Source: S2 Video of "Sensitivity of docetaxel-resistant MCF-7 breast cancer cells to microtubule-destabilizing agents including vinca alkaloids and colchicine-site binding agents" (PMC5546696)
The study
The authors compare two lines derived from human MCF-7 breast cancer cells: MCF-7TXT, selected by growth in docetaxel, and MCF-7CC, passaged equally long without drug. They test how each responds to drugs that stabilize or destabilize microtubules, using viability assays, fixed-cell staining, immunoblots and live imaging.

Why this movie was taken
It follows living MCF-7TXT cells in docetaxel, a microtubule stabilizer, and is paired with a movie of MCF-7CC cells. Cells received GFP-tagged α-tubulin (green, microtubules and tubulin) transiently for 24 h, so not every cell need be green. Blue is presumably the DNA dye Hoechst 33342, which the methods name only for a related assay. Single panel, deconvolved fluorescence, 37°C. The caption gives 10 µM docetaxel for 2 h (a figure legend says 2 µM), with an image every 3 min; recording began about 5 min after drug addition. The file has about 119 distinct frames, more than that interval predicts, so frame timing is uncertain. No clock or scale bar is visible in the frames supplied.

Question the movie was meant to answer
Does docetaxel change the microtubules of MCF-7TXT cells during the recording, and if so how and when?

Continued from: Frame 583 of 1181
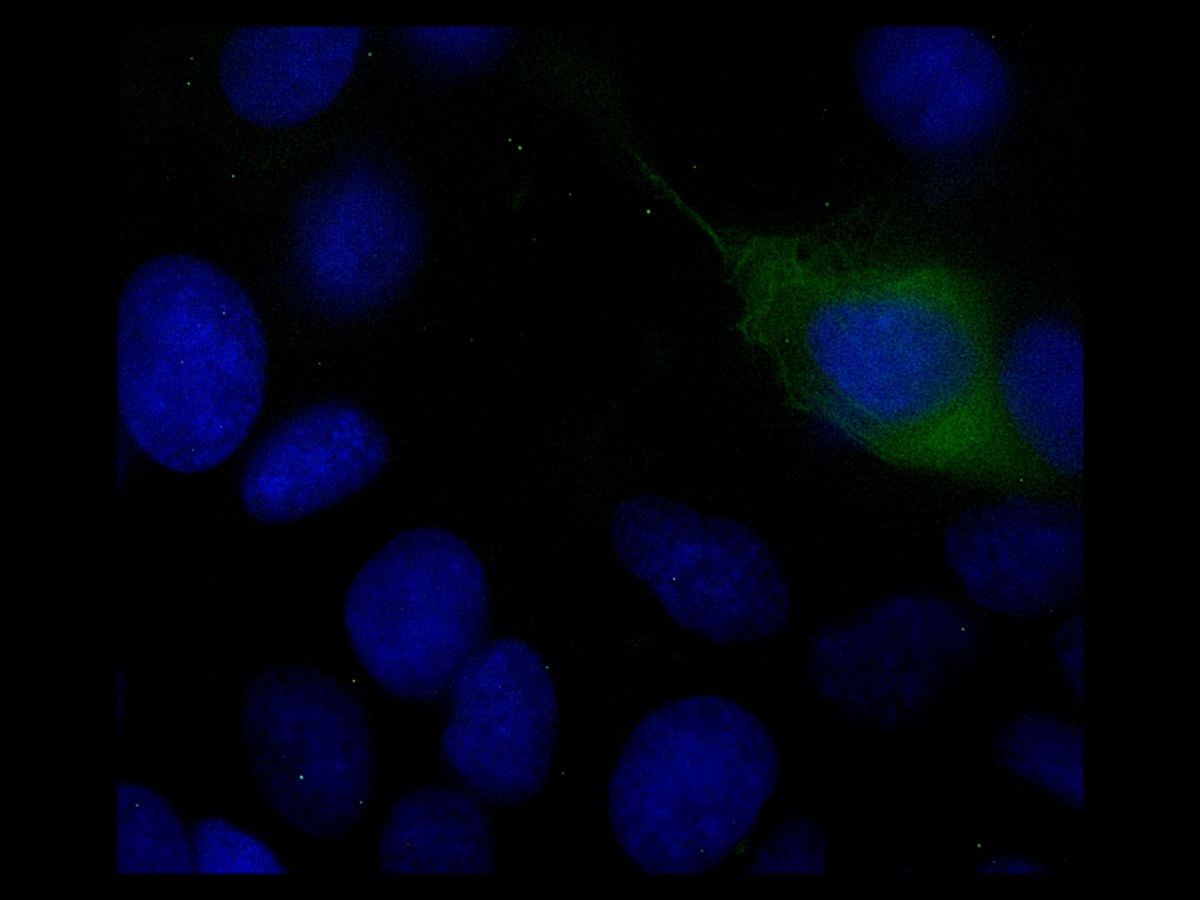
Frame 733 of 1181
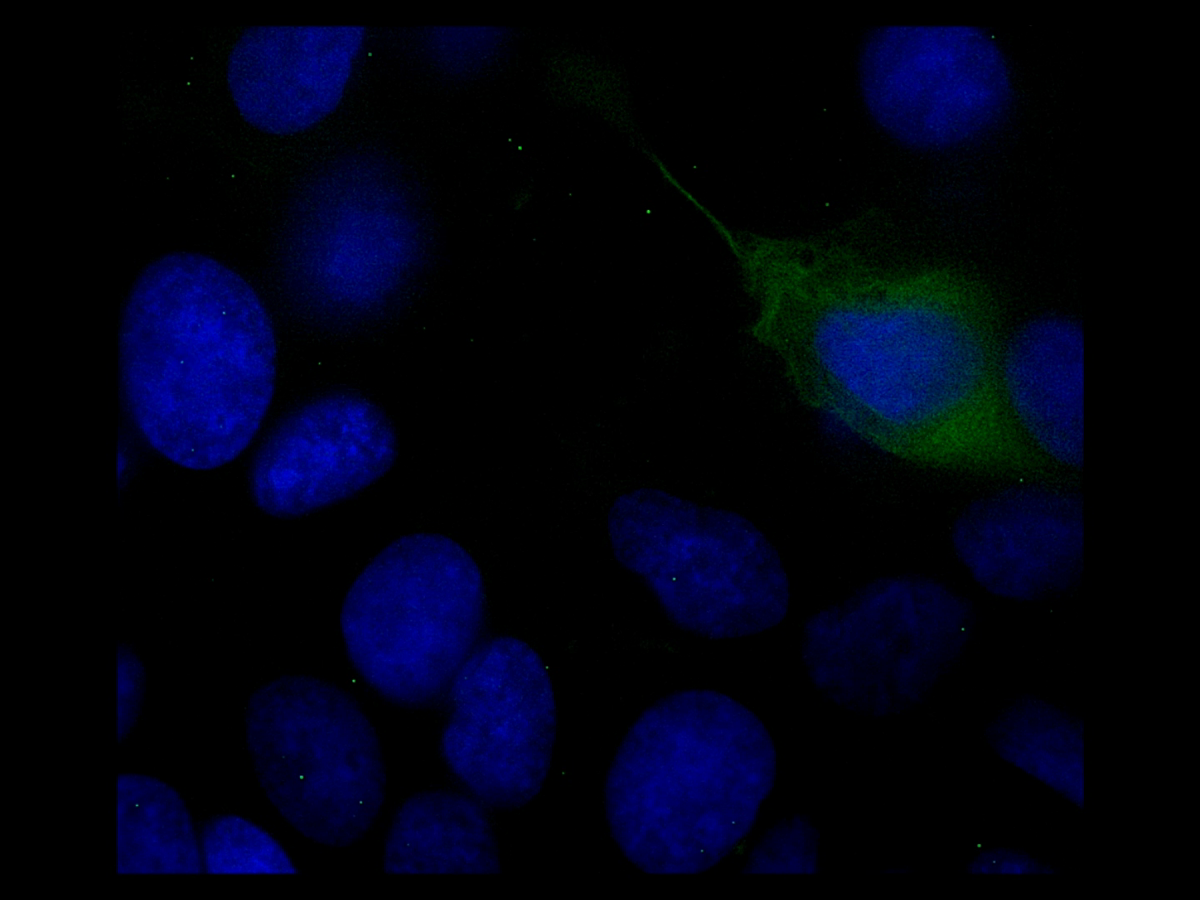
The GFP-tubulin cell is drawing in the margin around the base of its protrusion while keeping a connected microtubule network. Its pointed corner moves gradually toward the nucleus, by roughly a fifteenth of a nuclear length, and the loose loops give way to a more compact web. One strand running from the corner along the concave edge becomes brighter and broader as the edge retreats. Retraction probably comes from actomyosin contraction crowding microtubules together there. Docetaxel-driven bundling could add to this, but the change is local, and there is still no cell-wide bundling.

The protrusion's neck becomes a thin, straighter, tubulin-containing strand leading to a faint, broader tip. It looks stretched between an anchored tip and the retracting base, although sharper focus may contribute. Small tubulin-poor spaces near the base could be vacuoles or macropinosomes left by the earlier ruffling.

The elongated nucleus shows coarser chromatin patches, but its large neighbour does too, so focus is likelier than prophase. The mitotic neighbour stays too blurred to stage.

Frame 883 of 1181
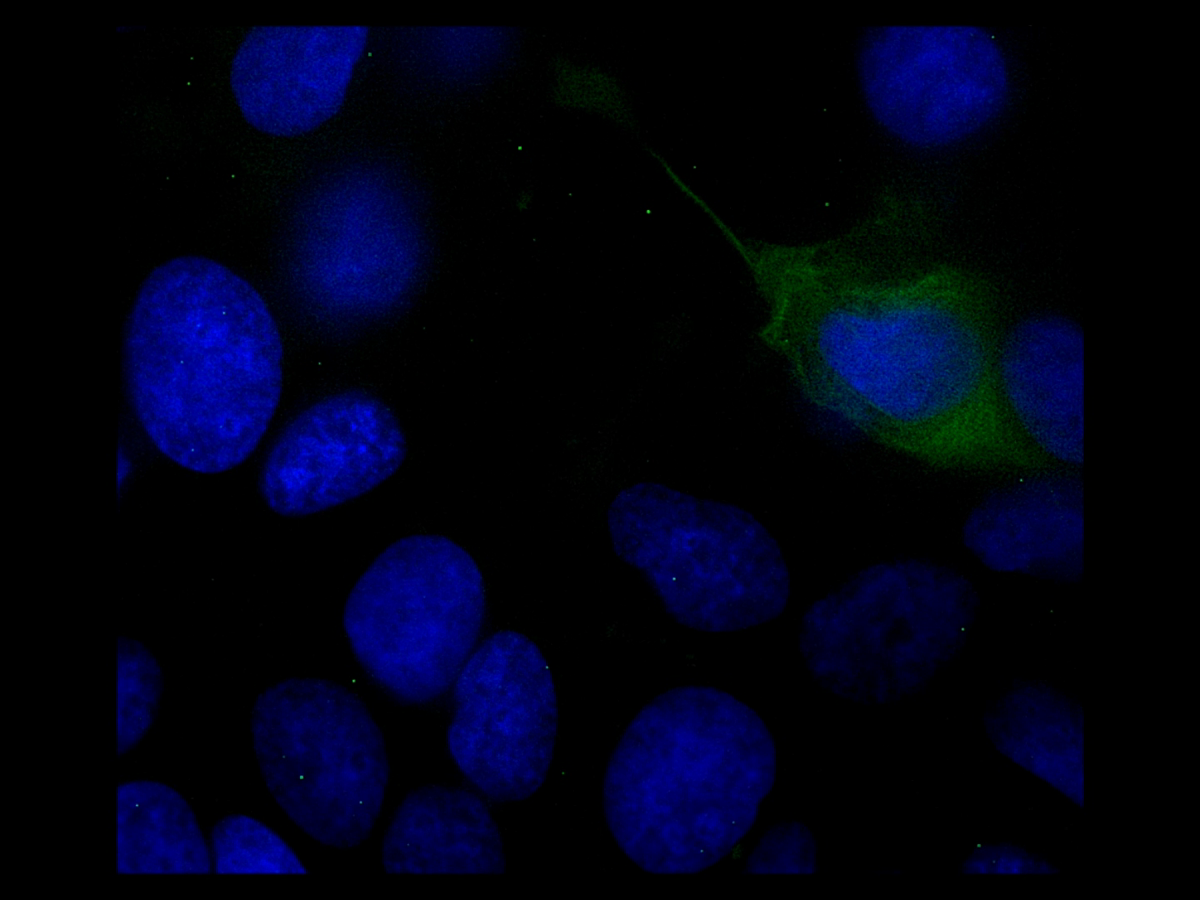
The GFP-tubulin cell continues to draw in the base of its protrusion while a neighbouring margin begins ruffling again, so docetaxel has not stopped it from remodelling its shape. The corner retreats about as far as in the previous interval, nearly all of it by frame 858, and the thin neck stays connected to its broader tip, consistent with actomyosin pulling against an anchored end. On the other side, a faint fringe extends into a curled lobe by frame 858, then spreads into a diffuse veil by frame 883, probably another actin-driven ruffle. The small tubulin-poor spaces near the base become hard to see; they may have shrunk, moved or left focus.

The strand along the concave edge now stands out clearly from the surrounding network, as a single smooth bar about as wide as before. It is the best candidate here for a local microtubule bundle, gathered by contraction, by docetaxel-stabilized polymer, or by both. Elsewhere, fine strands still curve beside the nucleus and a somewhat clearer arc borders its protrusion-facing side, without a cell-wide build-up of thick bundles. Individual microtubule dynamics cannot be judged.

The elongated nucleus shows increasingly coarse chromatin, but its large neighbour also sharpens and the DNA-dye signal is rising in the field, so this is not evidence of prophase. The mitotic neighbour remains too blurred to stage.

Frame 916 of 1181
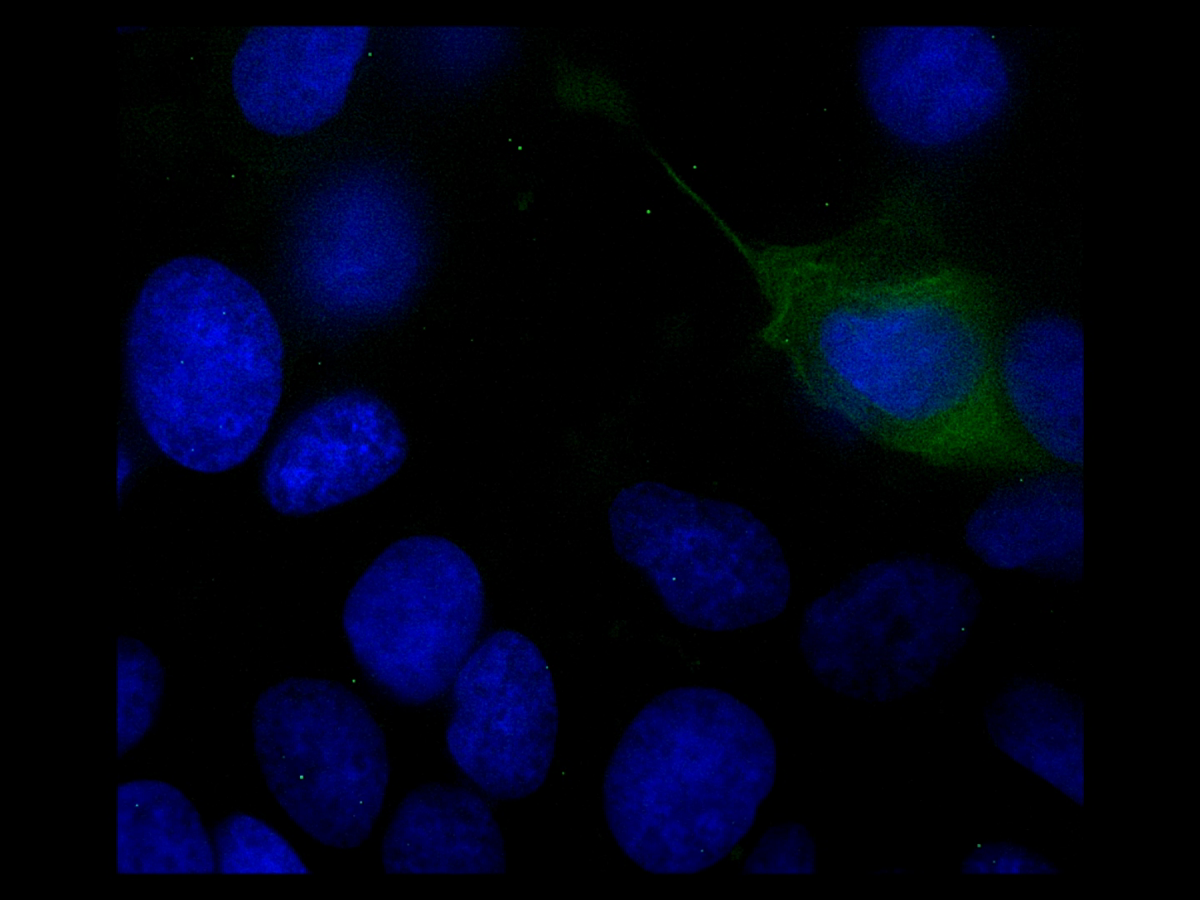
The GFP-tubulin cell changes little over this short interval, which contains only one new image. It is still in interphase, with its microtubule array intact. The ruffling margin has not withdrawn: its veil persists and spreads into a fan with a thin edge, somewhat stronger than before, so this round of ruffling is probably still under way, with actin holding out a thin sheet. At the base of the protrusion, the pointed corner stays where it was. The strand along the concave edge loses a little contrast but keeps its place and width. One slightly dimmer image cannot tell whether it is a stable local bundle or microtubules crowded by the contracted edge.

The neck still links the base to the broader tip, so slow retraction has not broken the attachment. A smoother arc borders the protrusion-facing side of the nucleus, but it is too small a change to count as bundling.

The elongated nucleus keeps the same chromatin patches and smooth outline, which gives no support for entry into mitosis. The mitotic neighbour remains too blurred to stage.

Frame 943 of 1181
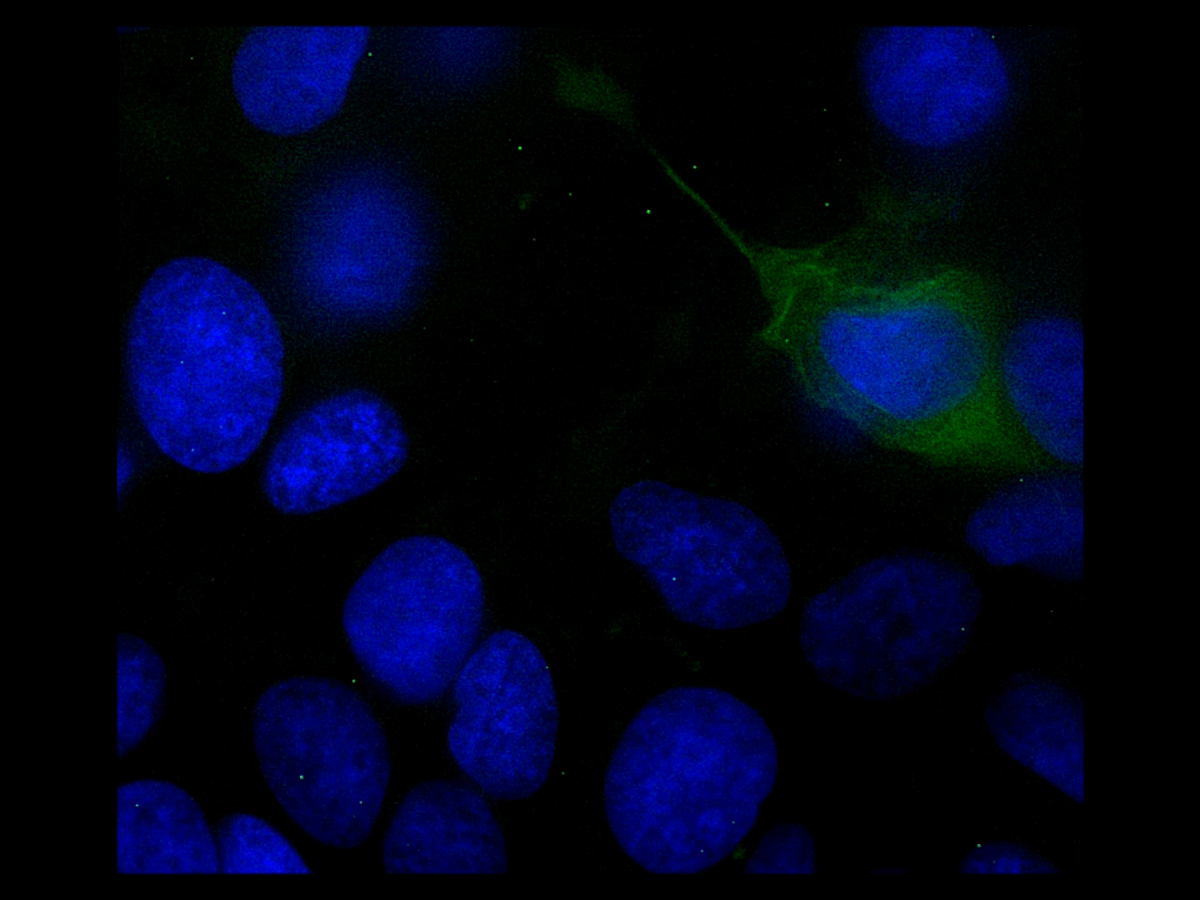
The GFP-tubulin cell holds its interphase shape and microtubule array, while the sheet on its ruffling margin broadens. Over this one new image the veil grows wider and somewhat stronger, probably because actin assembly is still extending it, so ruffling continues rather than dying down. The strand along the concave edge stands out strongly again, in the same place and at the same width, and fine arcs following the underside of the nucleus are slightly clearer. Several unlabelled nuclei also gain texture and brightness, so focus or signal level probably explains the small rise. What matters is that the edge strand has now lasted since about frame 733, some 20 min if the file spans two hours evenly. It therefore looks like a lasting local gathering of microtubules, although contraction could produce it as well as docetaxel.

The corner and neck barely move, so retraction has paused, with the protrusion still linked to its tip.

The blurred mitotic neighbour shows a hint of internal texture but no resolvable chromosomes, and the elongated nucleus keeps its smooth outline, so neither gives evidence of cell-cycle progress.

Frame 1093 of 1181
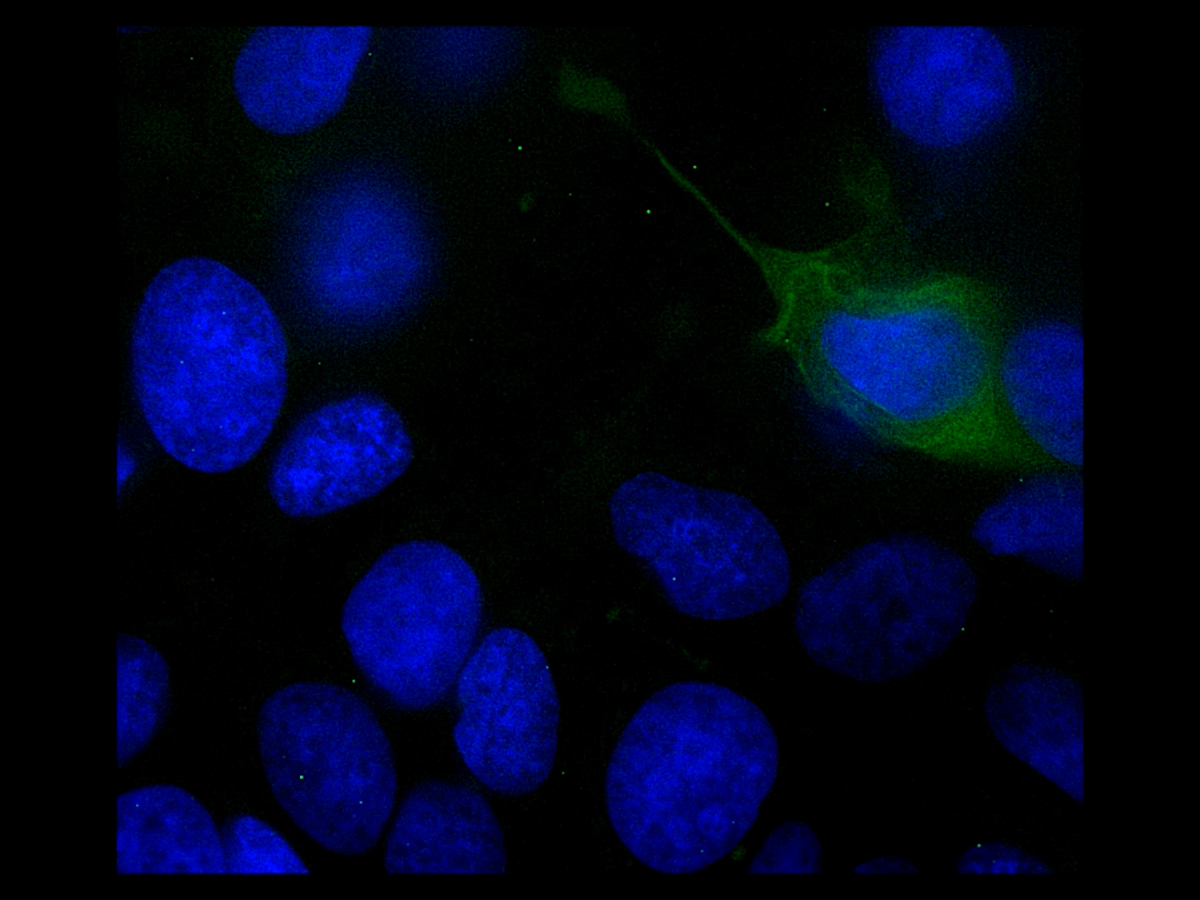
The GFP-tubulin cell keeps remodelling its edges while its interphase microtubule array persists. Its ruffling margin stays active throughout: the broad veil gathers into a compact, brighter lobe around frame 1043, then narrows and reaches outward as a faint upright flap by frame 1093, probably through continued local actin assembly. At the base of the protrusion, the edge between neck and pointed corner becomes slightly more concave while the corner and tip hold. This fits contraction pulling between anchored points. The bright strand lining that edge remains in every image, so it is a persistent local bundle or crowd of microtubules, not a passing fluctuation. Fine arcs still follow the underside of the nucleus, with no cell-wide build-up of thick bundles and no obvious microtubule loss.

Several unlabelled nuclei creep in different directions, some of those below the GFP cell moving toward it, which uniform stage drift cannot explain. Their cells are probably shifting or tugging on one another. The elongated nucleus keeps its coarse chromatin and smooth outline without condensing further, making prophase unlikely. The mitotic neighbour is still too blurred to stage.

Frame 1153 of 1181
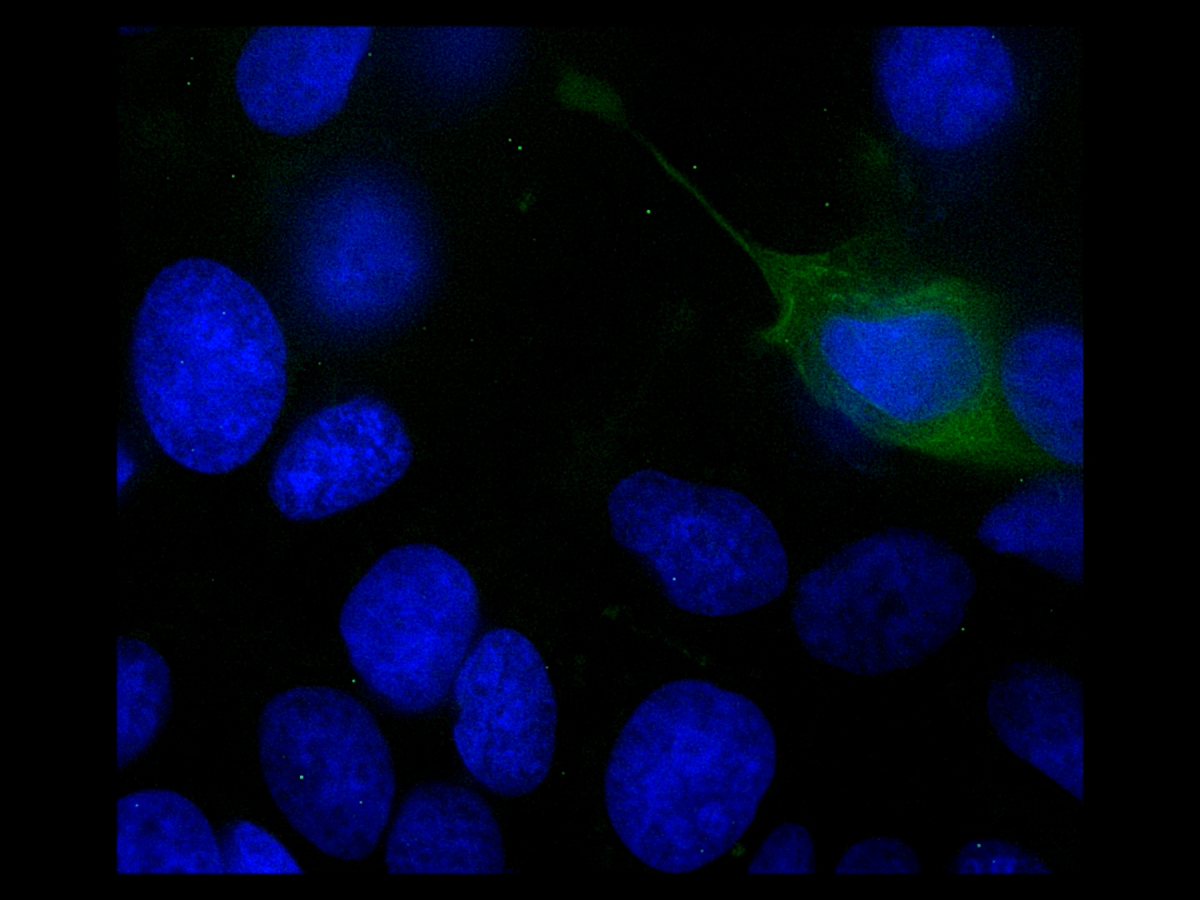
The GFP-tubulin cell thins its latest ruffle while its interphase microtubules stay arranged much as before. The upright flap first reaches outward as a narrower strip, then loses its connection to the cell body in this plane, leaving a faint patch near the neighbouring nucleus. The sheet nearest the cell body weakens while the outer patch persists, so its base may be disassembling, although a thin connecting sheet could simply lie out of focus.

In the protrusion's base, the looped strands give way to shorter, straighter pieces along the upper edge, which could be local rearrangement under tension or a slight focus change. The strand lining the concave edge near the corner persists with little change, as it has through most of the second hour. It supports at most a local bundle: the rest of the array shows no progressive thickening. The neck stays attached to the tip, with no clear further retraction.

Unlabelled nuclei keep creeping in different directions, as expected if their cells shift independently. The elongated nucleus shows more distinct dark channels through its chromatin, but it keeps a smooth outline and no separate chromosomes, so prophase remains unsupported. The mitotic neighbour is still too blurred to stage.

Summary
Microtubules and actin share the work of cell shape: polymerized tubulin supports the interior while actin assembly and contraction move the edges. Only one cell clearly expresses GFP-tubulin, and it stays in interphase throughout. At about 5 min in docetaxel (frame 1) it holds a fine perinuclear mesh with wavy strands entering a broad-necked protrusion. More parallel arcs appear by frames 100–229, then lose contrast by frame 367. At frame 583 a second image series begins at another focus, showing thin, looped filaments at the protrusion's base. That margin draws in steadily until about frame 858, then holds, while one strand along its concave edge brightens, broadens and persists through frame 1153. The neck remains a thin strand to a faint tip. Another margin ruffles repeatedly from about frame 221, with loops near frames 416 and 574, and almost continuously from about 858 to the end. A mitotic neighbour's chromosomes stay in place until it blurs at frame 583. The file holds about 78 distinct images, one every 10 frames and then, after frame 583, one every 30. If playback is even, these are 1 and 3 min apart, the recording lasts about 118 min, and frames 367, 583 and 1153 fall near 0.6, 1 and 1.9 h.

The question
The movie answers only partly. In this MCF-7TXT cell, docetaxel produces no progressive cell-wide bundling and no obvious microtubule loss that I can detect. Arcs at frames 100–229 look like early alignment but are hazy by frame 367. The clearest lasting change is the local edge strand from about frame 733, which contraction could also produce. In the paired MCF-7CC movie, coarse strands become more prominent along the cell margins, and the balance of coarse over fine texture rises further than here. That fits a weaker response in MCF-7TXT, but focus differs and each movie has only one or two labelled cells. The missing pre-drug baseline leaves very early effects open. Plus-end dynamics cannot be followed at these intervals, so the drug may have acted unseen: in earlier work, 10 µM docetaxel nearly stopped growth and shortening in both lines [PMC3900991].

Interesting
1. The labelled cell ruffles repeatedly at one margin (from frame 221, with peaks near 416, 574 and 943–1043). This may reflect persistent local Rac-driven actin assembly, or macropinocytosis. I am fairly confident of the activity, not its mechanism. Image an actin reporter with fluorescent dextran, with and without docetaxel and a Rac inhibitor.

2. The mitotic neighbour's individual chromosomes barely move relative to one another through frame 574, nearly an hour. The MCF-7CC movie also contains prophase-like and prometaphase-like figures that make no visible progress to its end, so the stall is not special to the resistant line. Docetaxel at 0.5 µM or more arrests MCF-7TXT mitosis [PMC3900991], and strong light delays chromosome alignment [PMC10620154]; a prophase stall would not need a spindle defect. Confidence in the stillness is high, in its cause low. Time mitoses with low-light histone, spindle and nuclear-envelope reporters, with and without drug.

3. The labelled nucleus, a smooth oval at frames 1 and 367, flattens on its protrusion-facing side by frame 574 and looks slightly indented there from about frame 883, as the base tightens and the neck persists. Cytoskeletal forces may be deforming it; paclitaxel deforms interphase nuclei in other cells [PMC12863304]. A different optical section could also explain this, so confidence is low. Collect z-stacks with a lamin marker, then sever the neck by laser or inhibit myosin II.

